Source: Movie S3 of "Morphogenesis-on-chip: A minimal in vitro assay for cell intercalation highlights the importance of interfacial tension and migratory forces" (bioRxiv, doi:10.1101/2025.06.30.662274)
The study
The authors confine small groups of cells on adhesive micropatterns to study cell intercalation (exchange of neighbours) outside a whole tissue. They wanted a pattern that holds four cells in a reproducible arrangement. Design was guided by earlier work on cell pairs, in which cell-cell junctions tended to settle over areas without matrix protein.

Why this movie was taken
It tests one of several candidate shapes, the semi-cross pattern. The cells are most likely MDCK epithelial cells, untreated; the caption does not say. The opening shows the pattern itself, bright on dark (patterns were coated with fibronectin and fluorescent fibrinogen): one diagonal line with a central square, plus four corner brackets. Later frames show cells in what looks like phase contrast. Layout: one enlarged panel at top left and 20 smaller panels, each a separate pattern; panels can be black, and only the enlarged one is filled in the last frame. Scale bars 20 µm. A printed clock reads 24:00 h in the last frame; the frame interval is not stated.

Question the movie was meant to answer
How do cells on this pattern position themselves over time, and which cells, if any, contact one another?

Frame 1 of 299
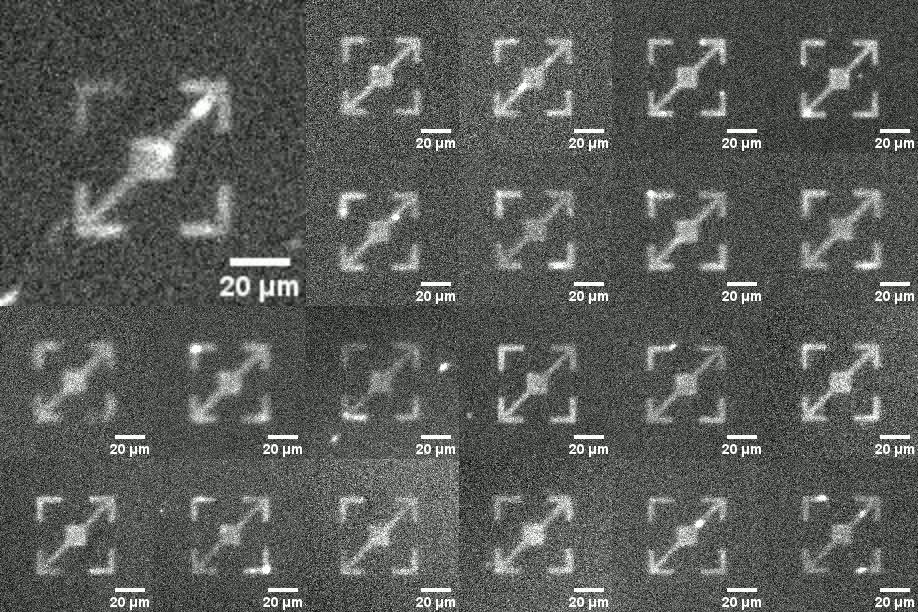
Small groups of epithelial cells, most likely MDCK, will be confined on adhesive islands about 50 µm across, and the question is which cells become neighbours. Integrins bind the fibronectin, letting cells spread and pull through actomyosin, while E-cadherin junctions hold neighbours together. Where a junction settles depends on the balance between its own tension and the outward migratory pull of the two cells. In earlier work on cell pairs, junctions tended to come to rest over matrix-free gaps, with each cell body anchored on matrix.

The semi-cross applies that rule to four cells. The fluorescent fibrinogen shows four corner footholds, but the diagonal joins only two of them, through a central square; the other two brackets are cut off by bare substrate. If each cell claims a corner, the two on the diagonal could probably advance along it and meet in the middle, keeping the other pair apart. Yet the continuous matrix might instead let one cell occupy the whole bar.

For now only the matrix is visible. All 21 islands share the same layout, although coating is uneven, with a faint bracket and bright protein patches on the enlarged one. This fluorescence view cannot show whether cells have already attached.

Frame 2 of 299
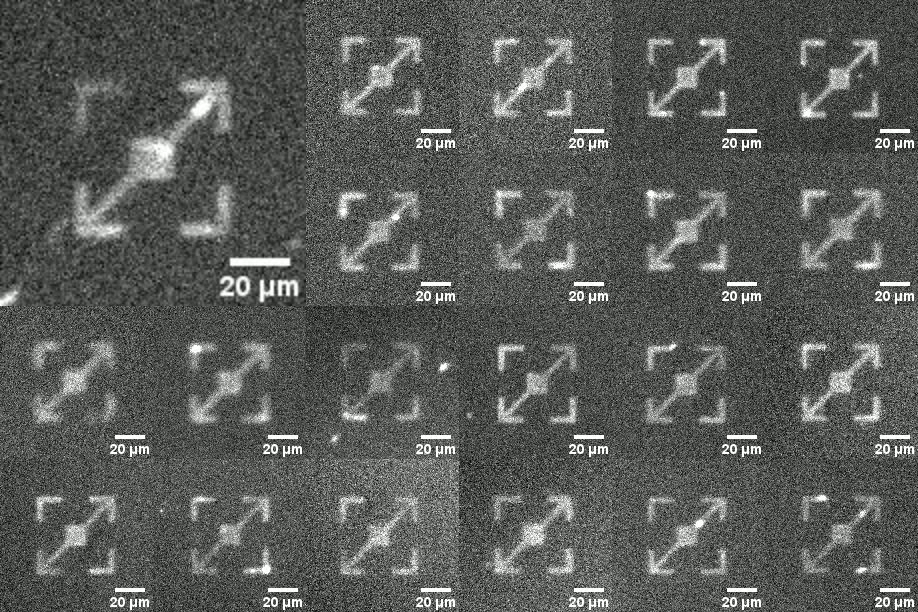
The matrix has not changed: every bracket, diagonal and central square keeps its shape and brightness, and the bright protein clumps stay exactly where they were, down to the one on the enlarged island's bar. No cell is visible yet, so nothing can be said about who sits where or who touches whom. The identical signal probably means that a single fluorescence image is being held as a title view, so it cannot be taken as proof that the coating is stable over time. That matters because epithelial cells can pull on, strip or add to the fibronectin beneath them, and any such remodelling during the experiment would not show here.

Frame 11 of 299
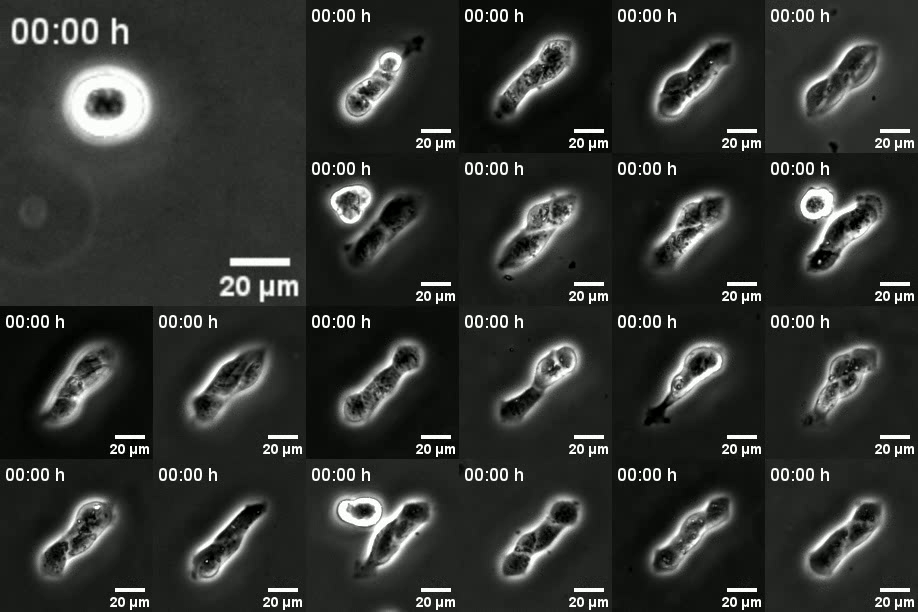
By the time the clock starts, the cells have already attached and sorted toward the continuous matrix. On the 20 small islands they lie stretched along the diagonal, and on 17 of these both isolated brackets are bare. Integrins probably find an unbroken track there, and a bar-bound cell would have to cross about 17 µm of bare substrate to reach a side bracket. Many groups narrow near the middle or show an internal boundary, suggesting two or more cells end to end, though phase contrast alone cannot confirm the number. Thin, phase-dark protrusions at a bar end on two islands probably mark flat, spreading lamellae.

On the other three small islands a round, bright-haloed body, one of them already lobed, sits over one isolated bracket beside the elongated group. On the enlarged island such a body is alone, over the bracket with the weakest fibrinogen signal. These bodies hold a bracket without spreading: weakly attached, recently landed, rounding for division or dying are all possible, and a bracket offers only about a fifth of the diagonal's area. This start favours occupation of the bar over one cell per corner, but how the cells got there was not filmed.

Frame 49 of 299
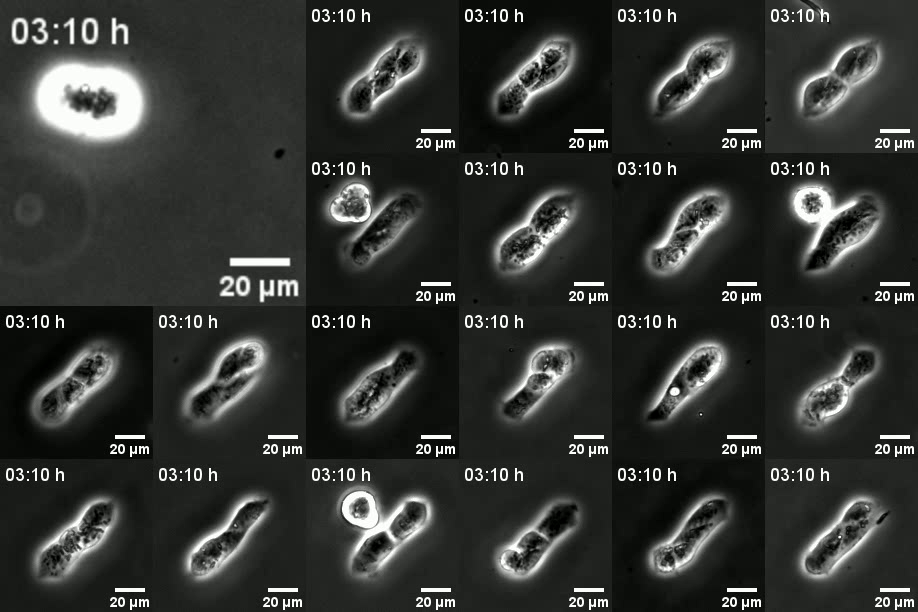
The bar-bound cells keep changing position against one another without leaving the continuous matrix: over three hours, all 20 elongated groups stay on the diagonal and none visibly spreads onto an isolated bracket. One group shows a cell trading partners. It starts with two cells side by side at one bar end and one at the other; from about 1:30 the nearer of the pair takes a middle place in line, and by 2:30 it lies beside the cell at the opposite end. Elsewhere waists and internal boundaries move, appear and fade, and several groups show two lobes meeting near mid-bar. Opposing migratory pulls probably push these boundaries back and forth, while junction tension favours short contacts.

The round bodies beside three groups still have not spread. On the enlarged island the body blebs vigorously at 0:40 to 0:45, shows two lobes from 0:50 to 1:10, is round again by 1:15 and becomes oblong from about 2:10. A division would explain this. So would blebbing of a poorly attached cell, known from stem cells that have yet to grip matrix (PMC6414319), and one round cell on another island blebs here without splitting. Poor adhesion fits the long rounding better than one prolonged mitosis.

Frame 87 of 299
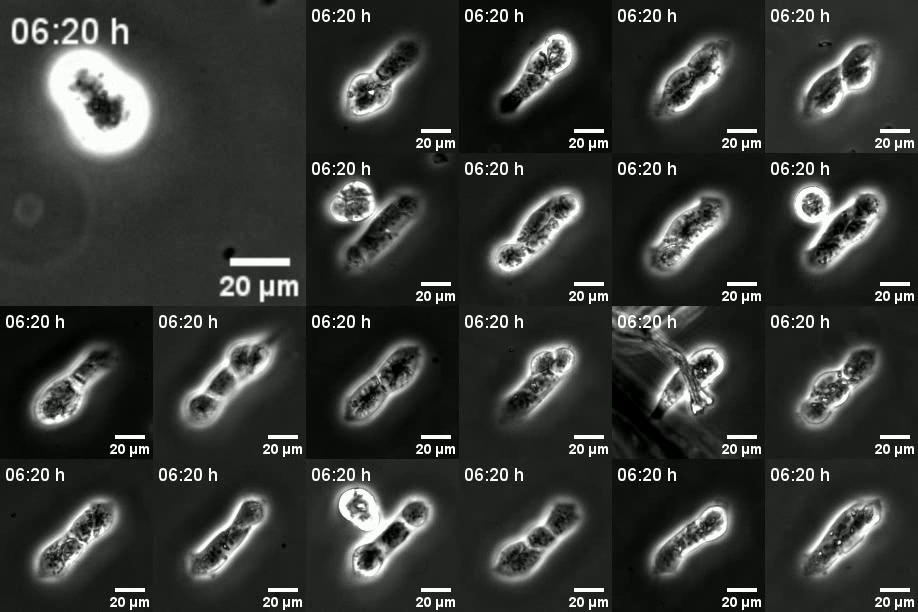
The bar-bound cells keep rearranging along the diagonal, and neighbours now meet both end to end and side by side. In one group, bodies lying along a long oblique boundary draw out by about five hours into a file of three, while the end body keeps a lengthwise boundary of its own, suggesting four cells. Two other groups hold a short middle cell between two end cells. Line tension shortening long junctions into crosswise ones would probably do this, though a division or a boundary coming into view could also raise the count. One group keeps its waist near mid-bar throughout. From about 3:30 a lengthwise boundary runs along one lobe, and near 4:00 along both, so its waist probably joins two side-by-side pairs; such a contact can persist there without a matrix gap.

No bar group has claimed an isolated bracket. The rounded bodies stay over theirs, and on the enlarged island the body swivels, alternately lengthening and shortening, with dark lines across it. It now looks like a small cluster of at least two cells; this lasting activity also argues against dying, suggesting that too little matrix limits spreading.

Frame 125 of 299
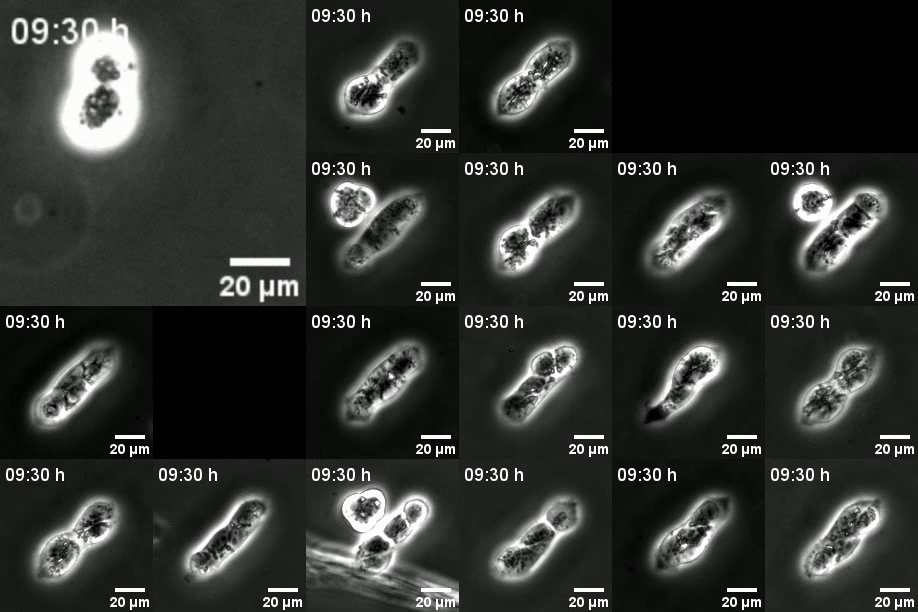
The bar groups keep exchanging contacts along the diagonal without settling into one arrangement. Several groups shift toward two similar lobes; one with a small end lobe and a long partner moves its waist nearly to mid-bar by 9:30. Yet two other groups lose their waists and become smooth rods, so a centred contact is probably often a passing balance of opposing pulls. Single file is also less stable than I suggested. One group has four bodies in line at 6:50, then its two end bodies turn side by side by 7:20. In another, the fuller end body shows a new boundary from about 7:00, and by 7:20 two middle cells lie side by side, holding the end cells apart for over an hour.

No isolated bracket is claimed by a bar group. One rounded side body pales and blebs at 7:35 to 7:50 and emerges with three lobes where there were two, which a division inside the cluster would explain. It then leans against its bar group. On the enlarged island two lobes swing back and forth about each other, supporting a cell pair held by cohesion, with little matrix to anchor its axis.

Three panels go black at different times, which says nothing about cell death.

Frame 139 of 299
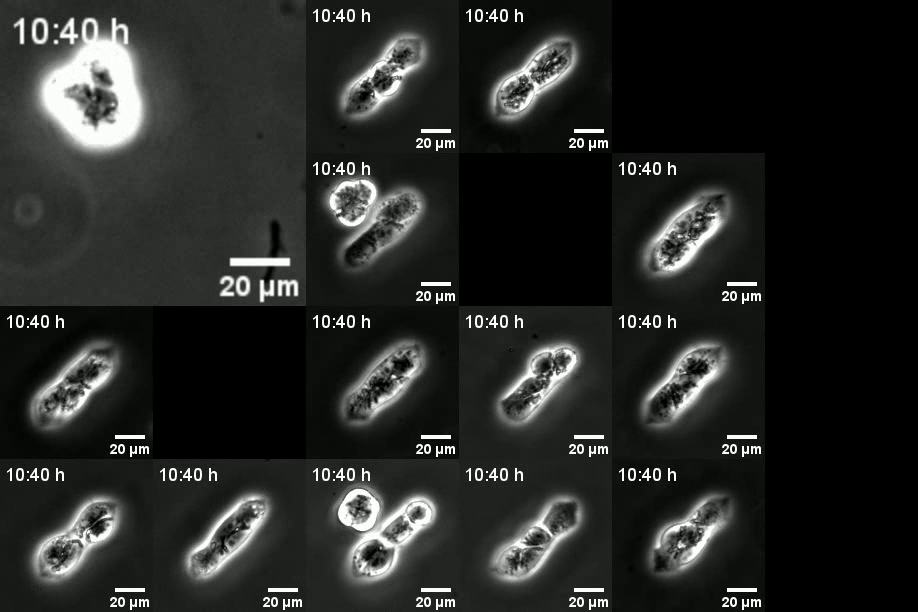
The bar-bound cells keep renewing their contacts, and some do it within tens of minutes. One group with a bulky lobe and a thin, dark tail at 9:30 fills its bar as an even rod by 9:55, then narrows again near the middle by 10:40. The tail cell probably re-spread along the fibronectin, although drifting debris crossed this group at 9:40 and may have disturbed it. A smooth rod beside a rounded cluster also develops a waist by 10:40, so losing the waist is reversible. In one group a pale cell bulging from the flank near mid-bar is drawn into line between its neighbours by 10:35, turning a side contact into end-to-end ones.

The group whose two middle cells had lain side by side passes through a file of three bodies near 10:00, but its end body shows a boundary again by 10:20, so the fourth cell was probably only hidden.

No bar group claims an isolated bracket. On the enlarged island one of the two lobes pales from about 10:00, and by 10:40 two small lobes stand beside the larger one. Division of that cell would explain the third body, though turning cells could look alike and no chromosomes are visible. Four more panels end, narrowing the sample.

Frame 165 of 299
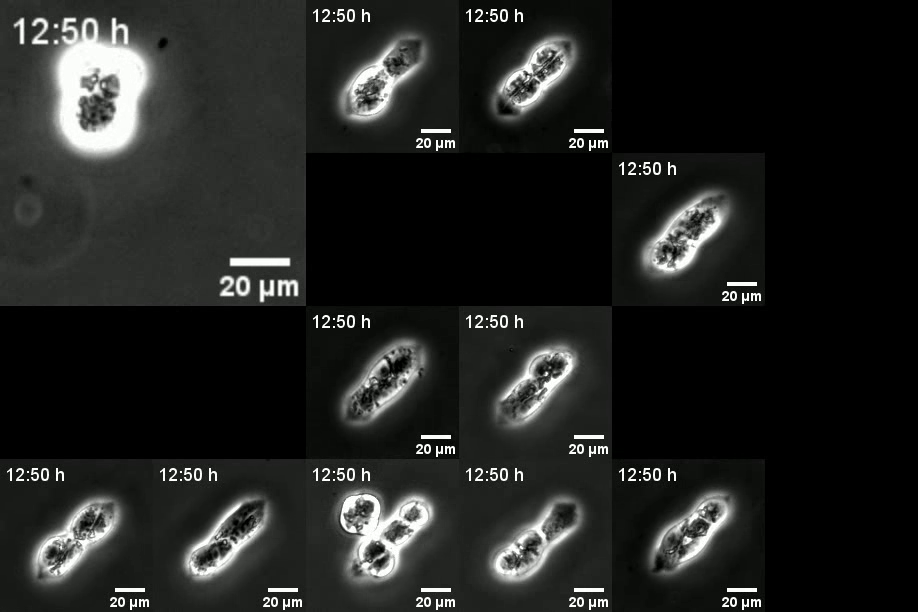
The bar-bound cells keep trading contacts, and end-to-end arrangements lose and regain compartments within an hour or two. One three-body file becomes, by about 12:05, a bulky lobe joined at a waist to a thin, dark one; an oblique boundary still divides the bulky lobe, so the middle cell has probably packed beside its neighbour. Another group keeps a flat end cell with a neck behind it and crowds three fuller bodies at the other end, two of them side by side. That flat cell is probably gripping the fibronectin and stretching the junction while its partners stay more contractile. Two even rods regain waists as another group's waist softens, again showing no general trap at mid-bar.

In one group the side cluster, which had pulled away from the bar, is still separate at about 12:20 and leans back against it by 12:50. The bar's end body keeps the internal boundary it has shown for hours, so contact with the cluster did not create it.

No bar group claims an isolated bracket. The enlarged island's body now shows two small lobes beside a larger one, favouring three cells. Only ten small panels remain.

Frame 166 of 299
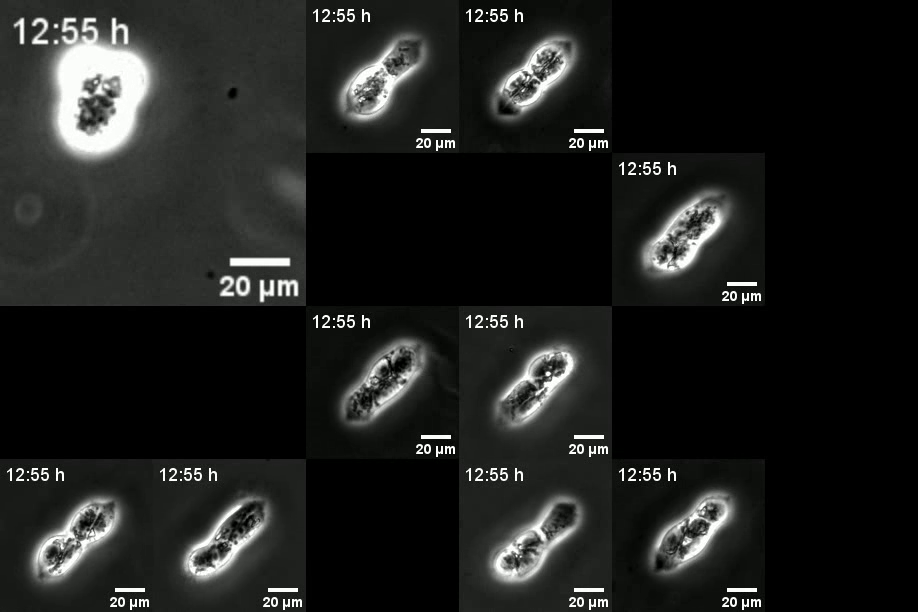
The bar-bound cells hold their arrangement over these five minutes. The nine groups still shown keep the same lobes, waists and necks, including the flat end cell stretched away from its fuller partners. The contacts are therefore steady on this short scale, and the rearrangements seen earlier build up over tens of minutes, as expected if cells slowly remodel adhesions and actomyosin tension rather than junctions abruptly failing.

The panel ending now is the group whose side cluster had just come back against the bar. Whether that meeting became a lasting adhesion or drew the cluster onto the bar cannot be followed. Among the remaining islands, only the enlarged one still shows a body off the diagonal.

There, the internal gaps that separated the lobes have become less distinct while the outline stays three-cornered. The cells may be pressing together or turning, so my count of three remains tentative.

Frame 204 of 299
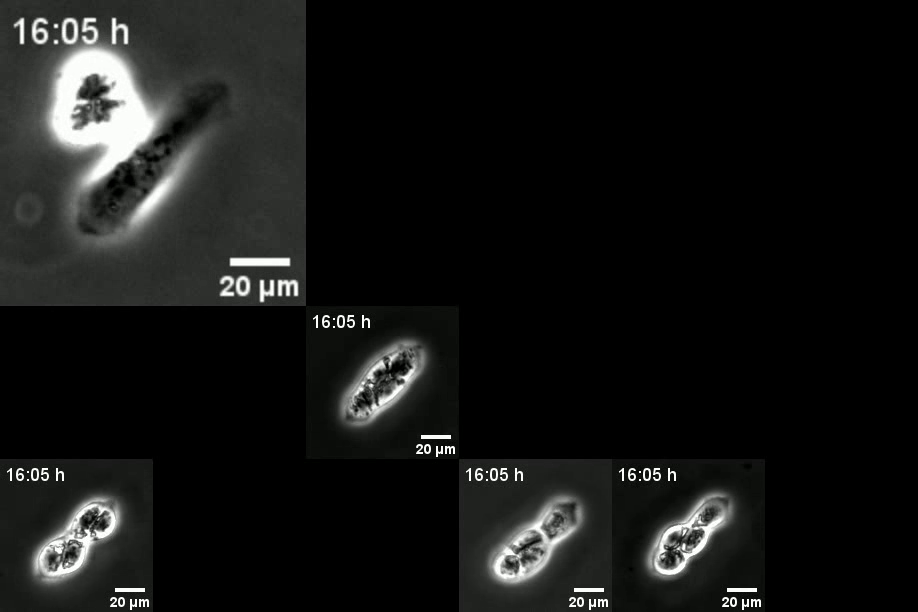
On the enlarged island, one cell finally claims the continuous matrix. The cluster, which has stayed over its isolated bracket until now, resolves into three lobes at about 14:20, and one swings toward the bar. By 14:45 that cell has sent thin arms both ways along the diagonal, with its body still joined to the two-lobed remainder, and by 16:05 it is a flat, phase-dark spindle along most of the bar. Reaching the longer track probably let integrins engage and actin-driven spreading take over within minutes. This supports three cells, suggests that the small bracket had offered too little matrix to spread on, and weakens my idea of ill health. The pair behind stays rounded, apparently still attached mid-bar, so one cell now occupies almost the whole bar.

Elsewhere one group reverses its asymmetry: its flat end rounds up as the opposite end thins between about 14:00 and 15:00, suggesting grip shifted along the bar. Another keeps its flat end cell and neck over three hours, so some contacts do last. No bar group claims an isolated bracket; only four small islands remain.

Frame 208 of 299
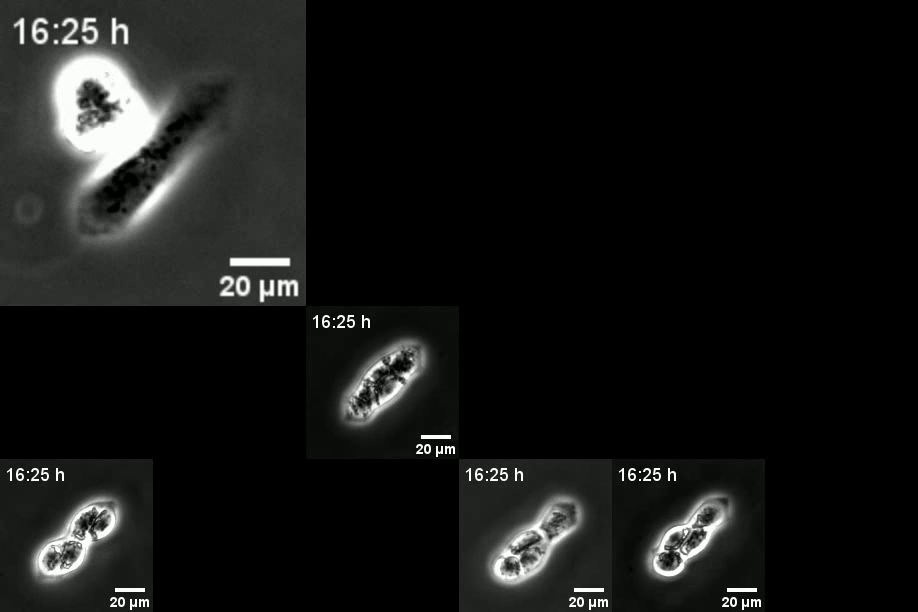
The spread cell on the enlarged island keeps its hold on the diagonal: over 20 minutes its spindle outline barely changes while dark granules move within it. Spreading has therefore probably reached a balance between integrin-based grip and actomyosin tension, with the bar setting the limit. The rounded pair stays attached beside mid-bar and sits slightly closer, partly closing the notch between them, while its internal boundary blurs. Cohesion may be drawing the pair in, but the bright halo hides the contact itself, and neither cell visibly reaches the matrix.

The clearest change is in one group that shows four compartments, the middle two side by side. Its fuller end cell rounds up from about 16:15 and a notch deepens between it and the middle cells. Higher cortical tension or weakened grip at that end would do this; so would entry into mitosis, which would fit the speed, but no division is visible. The other three bar groups keep their main contacts, including the long-lived neck behind the flat end cell.

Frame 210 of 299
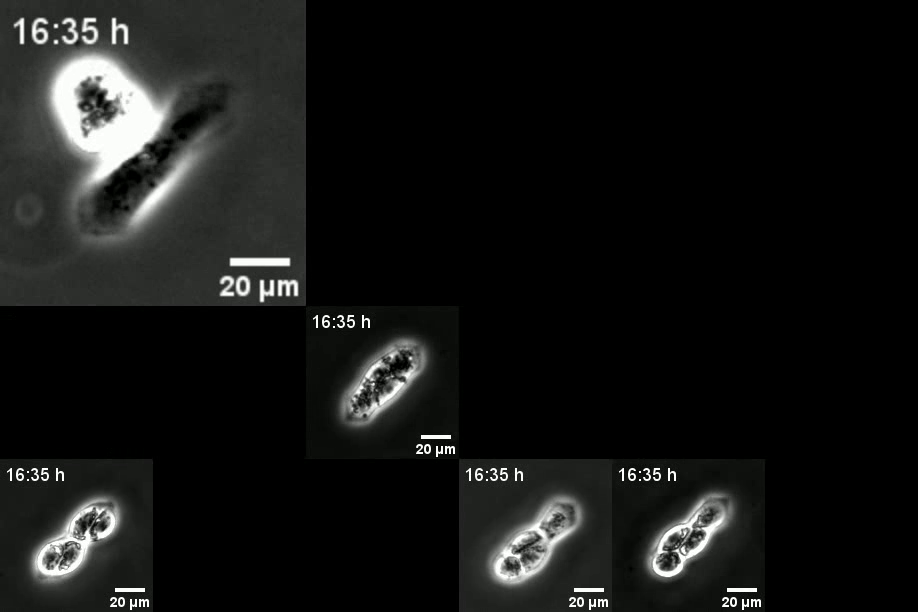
The spread cell on the enlarged island is still adjusting its grip: over ten minutes its end on the far side of the rounded pair's contact with the bar widens into a faint, flat margin, while the opposite end holds its outline. Actin-driven protrusion is probably pushing a thin lamella over the matrix at that bar end, so I put the spreading balance too firmly in my last note. The pair stays rounded beside mid-bar.

In the group whose end cell had rounded up, that cell stays notched off from the others and has not visibly divided, which leaves mitotic rounding open. The oblique boundary between its two middle bodies stays clear, supporting four cells with the middle two side by side.

The long-lived neck and the mid-bar waist in two other groups persist. A row of panels stamped 06:40 flashes up at 16:30, a movie-assembly error, not returning cells.

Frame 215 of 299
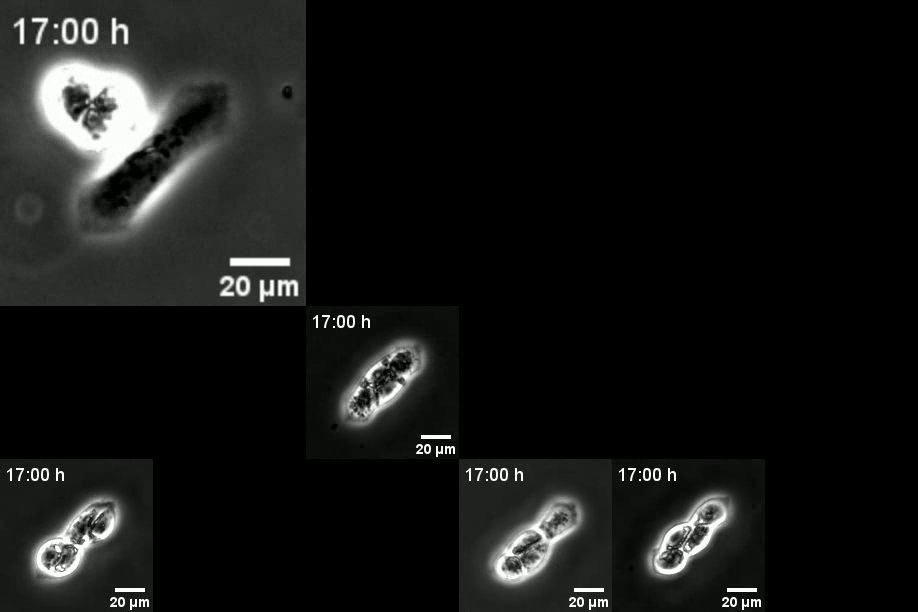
The end cell that had rounded up in one bar group settles back against its neighbours: by 16:45 its notch is shallower, and by 17:00 it is a broader, less sharply rounded lobe, with no division visible. This weakens mitotic entry and favours a passing rise in cortical tension or loss of grip, followed by renewed adhesion. The oblique boundary between its middle bodies persists, supporting four cells.

In the two-lobed group, the lobe at one bar end rounds up while the other lengthens to a flat, pointed tip, so grip probably differs at the two ends. The waist between them holds. Boundaries inside both lobes suggest that it separates two cell pairs rather than two single cells. The even rod shows compartments more clearly without changing its outline, and the long-lived neck remains.

On the enlarged island, the rounded pair turns and broadens away from the bar, and its internal boundary reappears. The spread cell's widened end becomes blunter, probably as the lamella fills the bar-end bracket.

